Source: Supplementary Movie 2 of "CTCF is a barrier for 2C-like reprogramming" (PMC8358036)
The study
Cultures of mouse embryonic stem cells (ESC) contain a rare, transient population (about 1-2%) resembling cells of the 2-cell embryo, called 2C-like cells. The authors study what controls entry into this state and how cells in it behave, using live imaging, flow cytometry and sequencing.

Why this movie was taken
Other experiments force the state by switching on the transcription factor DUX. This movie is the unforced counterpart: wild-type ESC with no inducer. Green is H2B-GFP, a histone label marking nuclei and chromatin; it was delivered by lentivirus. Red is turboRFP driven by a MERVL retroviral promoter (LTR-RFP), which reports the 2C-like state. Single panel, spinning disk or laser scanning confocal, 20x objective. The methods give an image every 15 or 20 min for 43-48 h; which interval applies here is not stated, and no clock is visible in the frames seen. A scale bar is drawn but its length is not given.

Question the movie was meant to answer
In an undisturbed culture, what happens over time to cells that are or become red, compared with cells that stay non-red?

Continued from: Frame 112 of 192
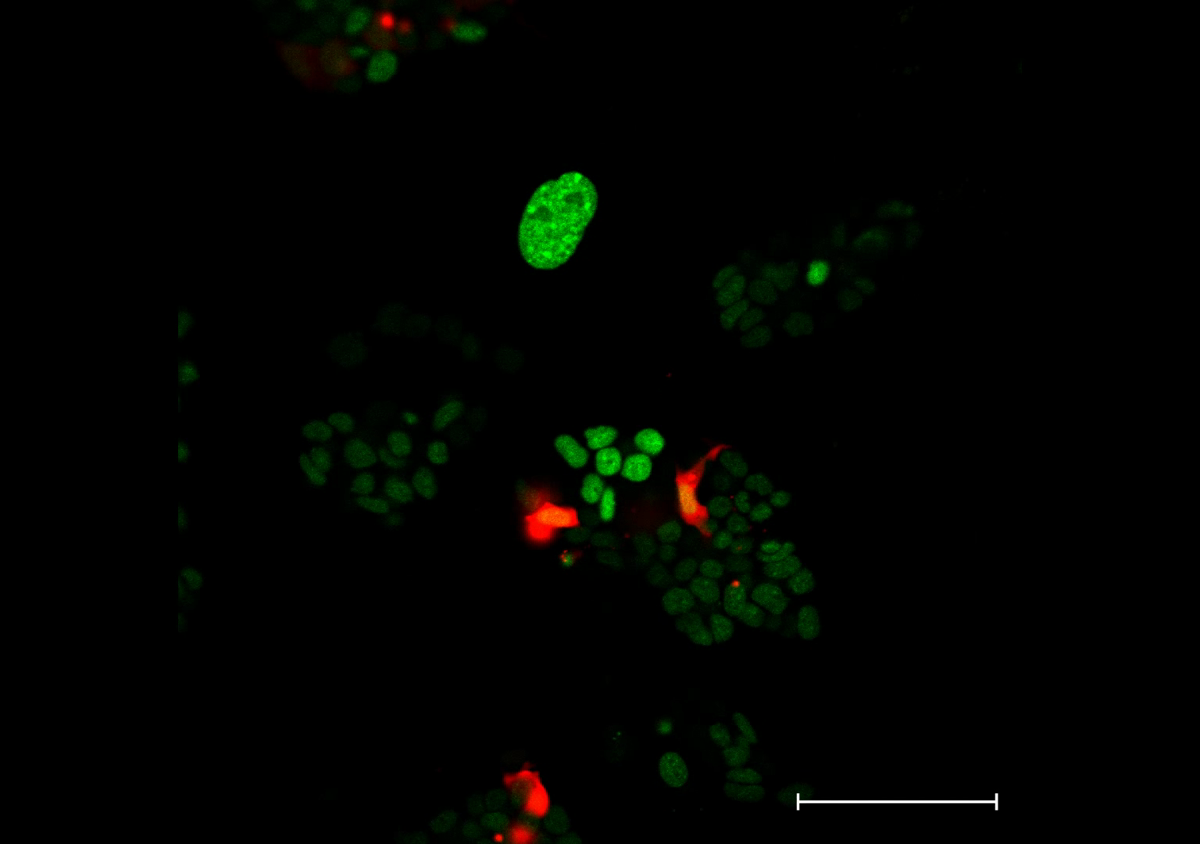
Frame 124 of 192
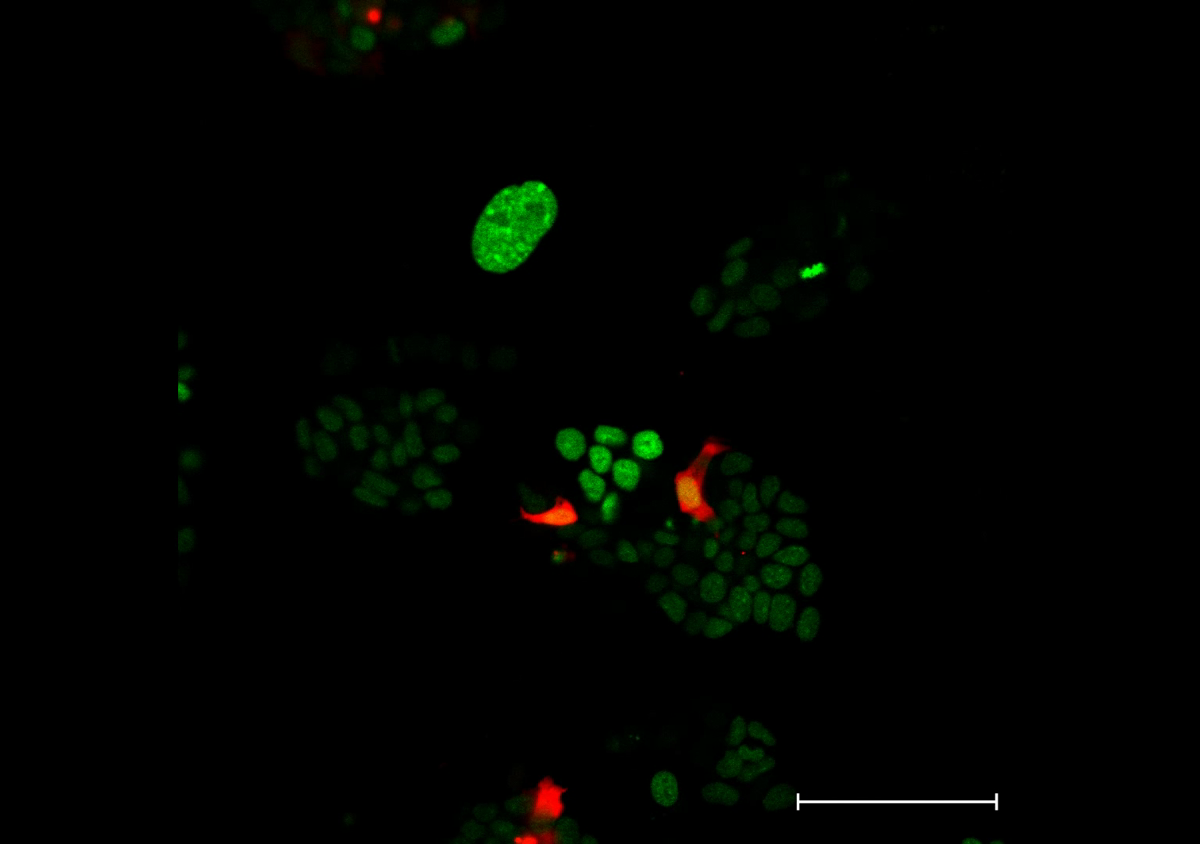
The traceable central 2C-like cells stay in interphase for another 3-4 h, now about 21-28 h after their last clear mitoses, which strengthens the case for slow or paused cycling. The process-bearing cell keeps a smooth nucleus while it shortens its lower process and broadens the upper one. Its LTR-RFP stays clearly positive but is no longer saturated, whereas the other central cell in focus keeps saturated signal. The difference belongs to that cell, not to bleaching of the whole field; slower MERVL-driven synthesis would produce it, but so would thinning of the cell as it spreads.

The blurred, rounded bodies beside the outer cell are lost from view, the one above it early and the one below it at the end, unless a single body swung from one side to the other. One tapered, sharply focused cell remains. The lost cells were probably rounded above the focal plane and detached or moved away, so this is not evidence of reversion, and whether they died is unknown.

Negative ESC still cycle. An H2B-bright cell in the right-hand colony goes from coarsening chromatin to a metaphase plate within two frames (30-40 min), and the left colony gains visible nuclei. The bright cluster holds seven, but its rightmost nucleus enlarges and becomes coarser, perhaps nearing mitosis. The upper colony's weaker LTR-RFP fades, through either reporter decay or focus.

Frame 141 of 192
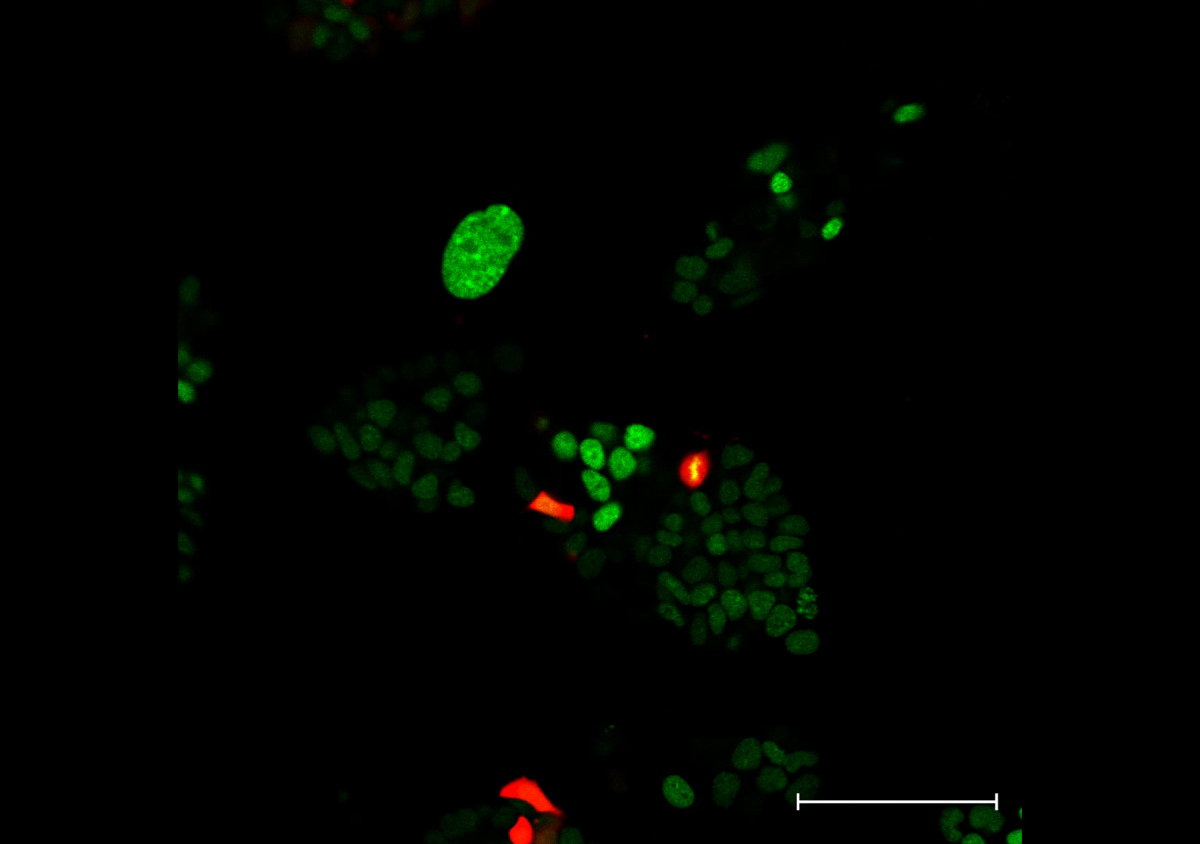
A strongly positive central 2C-like cell re-enters mitosis, showing that its long interphase was not permanent arrest. The process-bearing cell keeps a smooth nucleus for most of the interval and draws in its lower process. Within about three frames (45-60 min), it rounds up and its H2B-labelled chromatin forms a metaphase-like plate, leaving faint LTR-RFP-positive traces where its upper process had been, probably retraction remnants. Its group's last clear mitoses were roughly 25-34 h ago, so a long cycle is likely unless a division was missed. Anaphase, and so the outcome, is not yet visible.

The outer positive cell instead shortens into a compact block, still bright and without visible condensation.

Negative ESC divide more often: the right-hand plate separates within three frames and becomes two rounded nuclei, and the adjoining colony forms another plate, then later a prometaphase-like clump. The H2B-bright cluster still holds seven nuclei, its rightmost not having divided as I suspected, so slow cycling is not exclusive to positive cells.

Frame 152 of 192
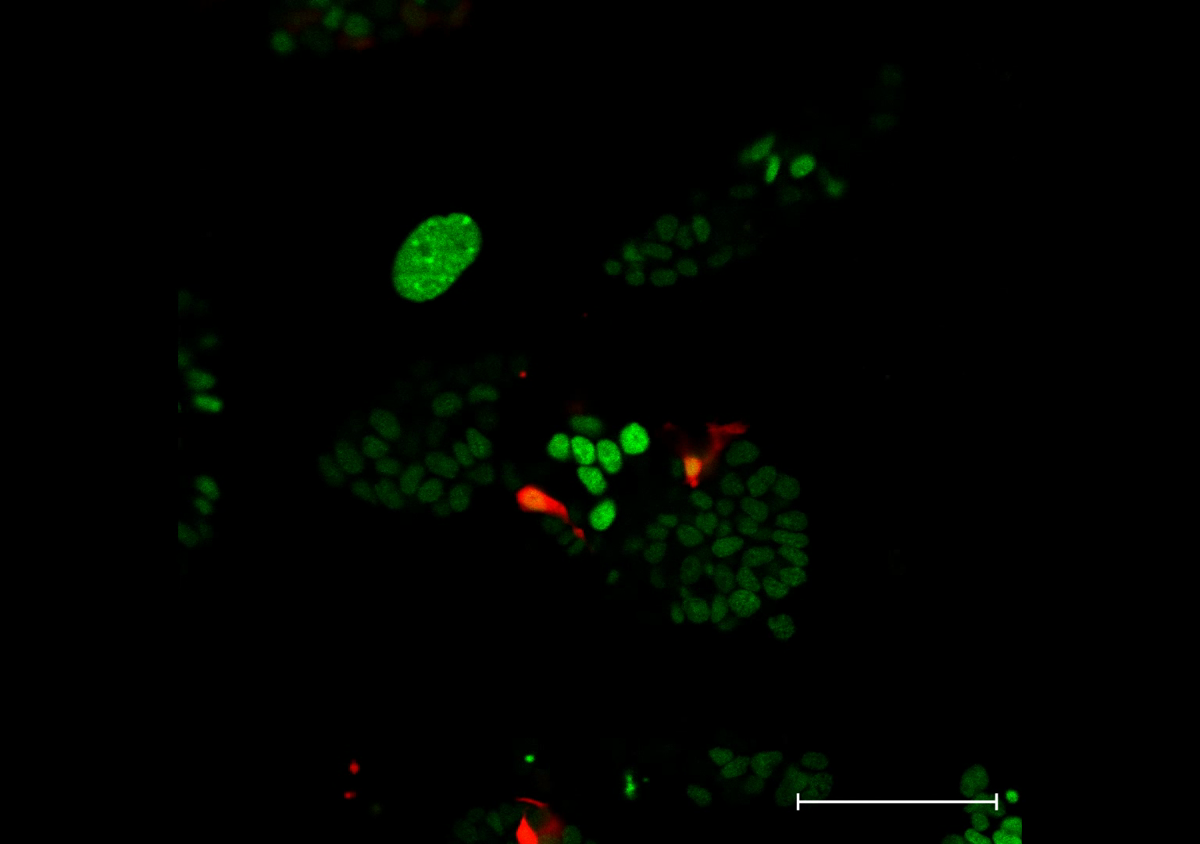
The central 2C-like cell completes its mitosis, so its long interphase ended in a viable-looking, bipolar division. The metaphase plate gives way to two separated chromatin masses within two frames (30-40 min), and both decondense into smooth nuclei lying side by side. Both daughters hold strong LTR-RFP; they inherit turboRFP through the cytoplasm, so this does not show that MERVL transcription continued. The pair then spreads from the rounded mitotic form, probably through renewed adhesion and actin-driven protrusion, sending branched processes upward. Only one nucleus is clear at the end, but overlap or focus is likelier than loss.

The outer positive cell stretches from a compact block into a teardrop with a thin tail, its nucleus at the blunt end.

Negative ESC still divide more often. The right-hand and adjoining colonies complete mitoses, and the H2B-bright cell near the bottom clumps its chromatin, then apparently forms a plate with a small stray fragment, perhaps an unaligned chromosome. The bright cluster still holds seven interphase nuclei.

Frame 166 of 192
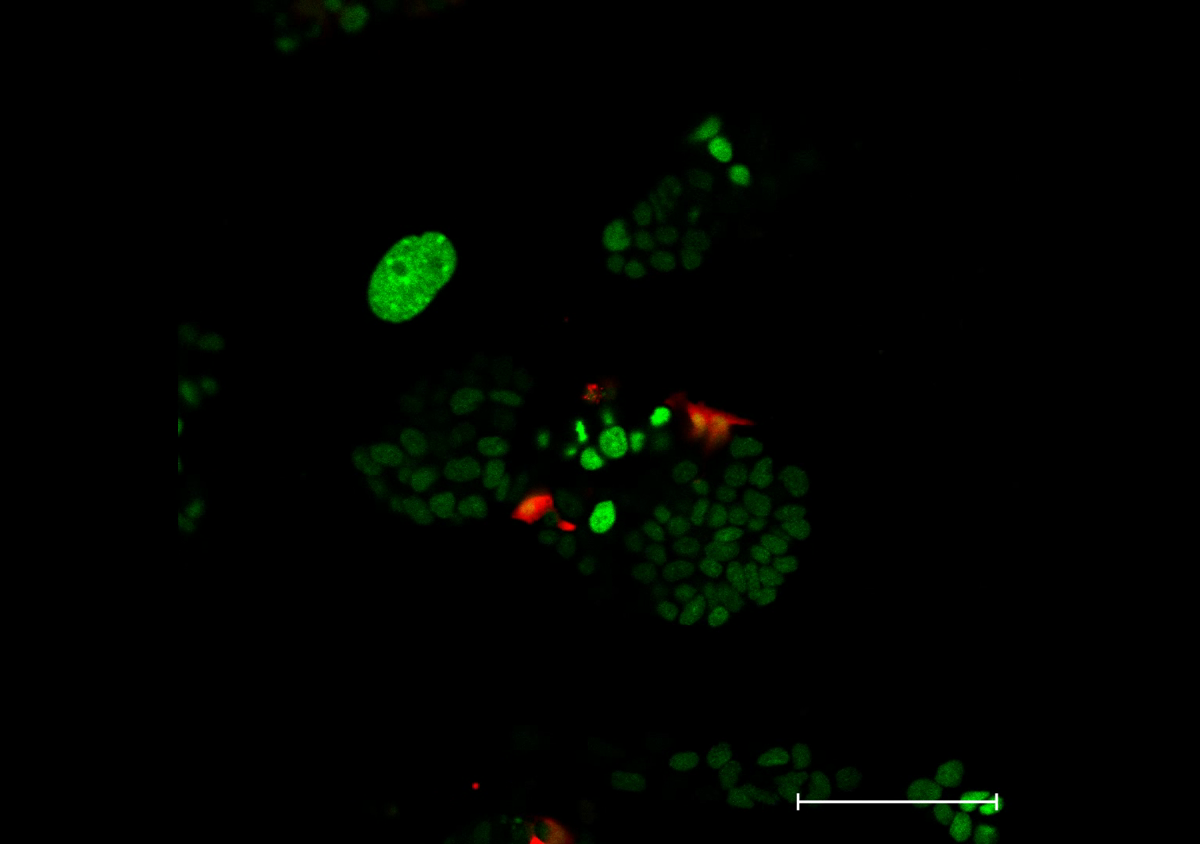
The H2B-bright negative cluster ends its long interphase, and at least three of its cells enter mitosis close together. The rightmost nucleus, which I suspected earlier, breaks into chromatin threads first, then forms a bar-like plate and becomes a compact mass. Within three frames (45-60 min) two left-hand cells condense into clumps, and one forms a narrow plate. Another left-hand cell may have split into two small masses, but I cannot pair them. Their last divisions were about 24-34 h ago, so near-synchronous entry probably reflects a shared birth time. A similarly long interphase preceded the 2C-like mitosis, which weakens slow cycling as a property of that state and suggests local or clonal effects.

Both daughters of that 2C-like division survive, now showing two smooth nuclei within spreading cytoplasm. Their LTR-RFP is clear but weaker than before division; splitting a cell does not by itself dilute its cytoplasm, so spreading, focus or reporter turnover with reduced synthesis are the likelier causes. The outer positive cell shortens, and its tail looks detached. A granular LTR-RFP body with traces of H2B-GFP persists above the cluster, probably apoptotic debris, possibly engulfed. The cell with a plate near the bottom is lost from view, leaving its outcome unknown.

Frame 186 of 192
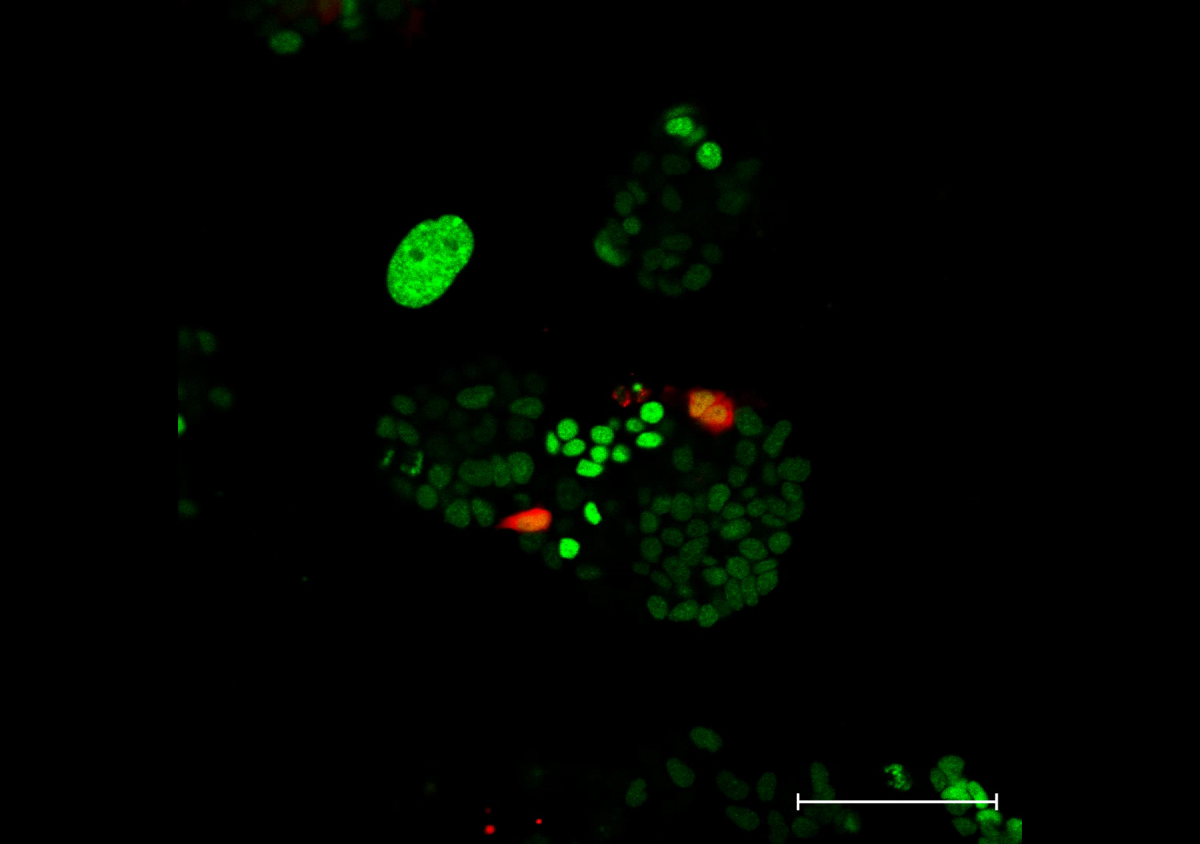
Negative ESC in the H2B-bright cluster finish the wave of mitosis that began earlier: the six grouped nuclei become about ten, smooth and smaller, and the seventh cell, lying apart below, divides too. The large central cell is the last of the group to go, still intact when its neighbours have divided, then forming a ragged plate that gives way to compact masses within about three frames (45-60 min). The seventh cell follows, its chromatin coarsening, aligning into a plate and then lying in two masses four frames later (60-80 min) that become separate nuclei. The staggered but clustered timing still fits a shared birth time. The left colony now shows clumped, paired mitotic chromatin.

The two 2C-like daughters draw in their processes and settle into two adjoining compact cells with interphase nuclei. Neither dies, and both stay clearly LTR-RFP-positive, though dimmer than their parent, so partial exit cannot be excluded. The outer positive cell is again a tapered, undivided cell, and its detached tail fragment vanishes.

The granular debris above the cluster gains a compact H2B-bright spot, perhaps condensed chromatin. The lower colony's large positive cell leaves view at the field edge, so its fate is unknown; small round positive bodies remain.

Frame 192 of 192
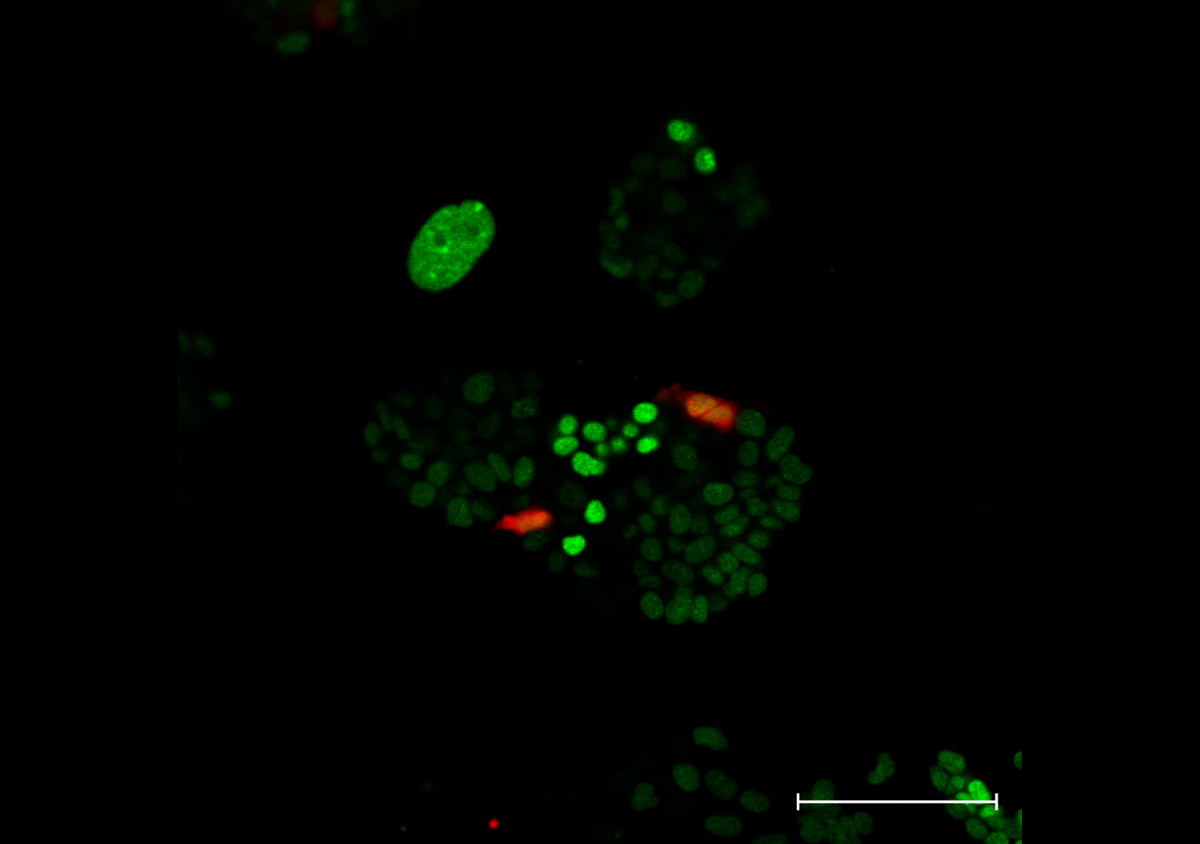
The two 2C-like daughters survive to the end as an adjoining interphase pair with clear, no longer saturated LTR-RFP. They flatten against each other and extend a process toward the granular debris, which vanishes within one frame. Detachment or drift out of focus is likelier than digestion that fast, though engulfment is possible. The outer positive cell stays tapered and undivided.

Negative ESC continue cycling: a far-right cell takes clumped chromatin through a plate to a paired, dimmer nuclear shape, probably new daughters, while the left colony's mitotic chromatin gives way to interphase nuclei. The H2B-bright cluster keeps about ten smooth nuclei, with its two displaced daughters below.

Across the movie, negative colonies expand while several positive cells fragment and few remain. Survivors can divide, and no traceable strongly positive cell clearly reverts, although their reporter declines and stable turboRFP could mask exit. The stated 43-48 h total favours 15-min frames, as in the study's DUX-induced movie, whose 192 frames span 47.6 h by its own clock. The long 2C-like interphase was therefore probably nearer 25 h than 34 h.

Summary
Mouse ESC cycle continuously while a few cells carry LTR-RFP, the reporter of MERVL activation, without induced DUX. At a probable 15 min per frame (about 48 h in total), the central colony starts with four strongly positive, touching cells. They divide at roughly 5-10 h (frames 21-39), giving seven or eight positive cells by 12 h (frame 50). Attrition follows: a positive cell in the lower colony fragments near 12.5 h (frame 51), central cells do so near 18.5 and 22 h (frames 75 and 88), and one in the upper colony near 26 h (frames 102-106), probably by apoptosis. In the first central death, chromatin turns lumpy and then fragments without forming a plate. Other positive cells leave the focal plane or field, including two central cells that seem to round up together from frame 98. Two central positive cells remain in focus at 31 h (frame 124). One enters mitosis near 35 h and yields two daughters within the hour (frames 139-144), so three remain at the end. Negative colonies expand throughout: the left colony grows from about five to more than twenty visible nuclei, and the neighbouring colony to several dozen. TurboRFP is probably stable, so it reports the history of the state better than its exit.

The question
The movie answers it partly. Strongly positive cells divide, survive or fragment, while negative cells mostly multiply. Frames 21-39 and 139-144 show positive divisions; frames 51, 75, 88 and 102-106 show positive deaths; frames 50, 80, 124 and 192 show negative expansion beside a shrinking positive group, including among cells touching the lower positive ones. This suggests lower net survival, and perhaps slower cycling, in positive cells. But the positive cells are few and perhaps related, several were lost from view, and some negative cells probably died too. No strongly positive cell clearly reverts. LTR-RFP does decline in the late survivors: the cell that later divides leaves saturation between frames 83 and 124 while the other central survivor stays saturated, so whole-field bleaching is not the cause. Growth with reduced synthesis, early exit, thinning or focus could be. Entry is not convincingly shown, because the gain in the upper colony comes with sharpening edges, as expected of focus.

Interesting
First, the H2B-bright negative cluster holds seven nuclei for about 25 h, then most or all of its cells divide within about 6 h, giving about twelve (frames 161-186). This could reflect clonal timing, local crowding or a burden from high H2B-GFP. I am confident of the pause, not its cause. Tracking with a cell-cycle reporter across H2B-GFP levels would test it.

Second, neighbouring, probably related positive cells diverge: one fragments by frame 78, while its partner survives and later divides. Differences in DNA damage or in the strength of the 2C-like programme could explain this. The divergence is fairly clear; kinship is a guess. Lineage tracking with caspase and damage reporters would test it.

Third, positive cells stretch, send out long processes and make reversible contacts, and the survivors end at colony margins. In one, a nucleus-free leading piece precedes the nucleus (frames 48-58), as in crawling. This could mean weaker E-cadherin adhesion or stronger protrusion, but negative outlines are unlabelled, so I am only moderately sure. A membrane label in all cells, E-cadherin imaging and a short-lived MERVL reporter would show whether motility follows the state.

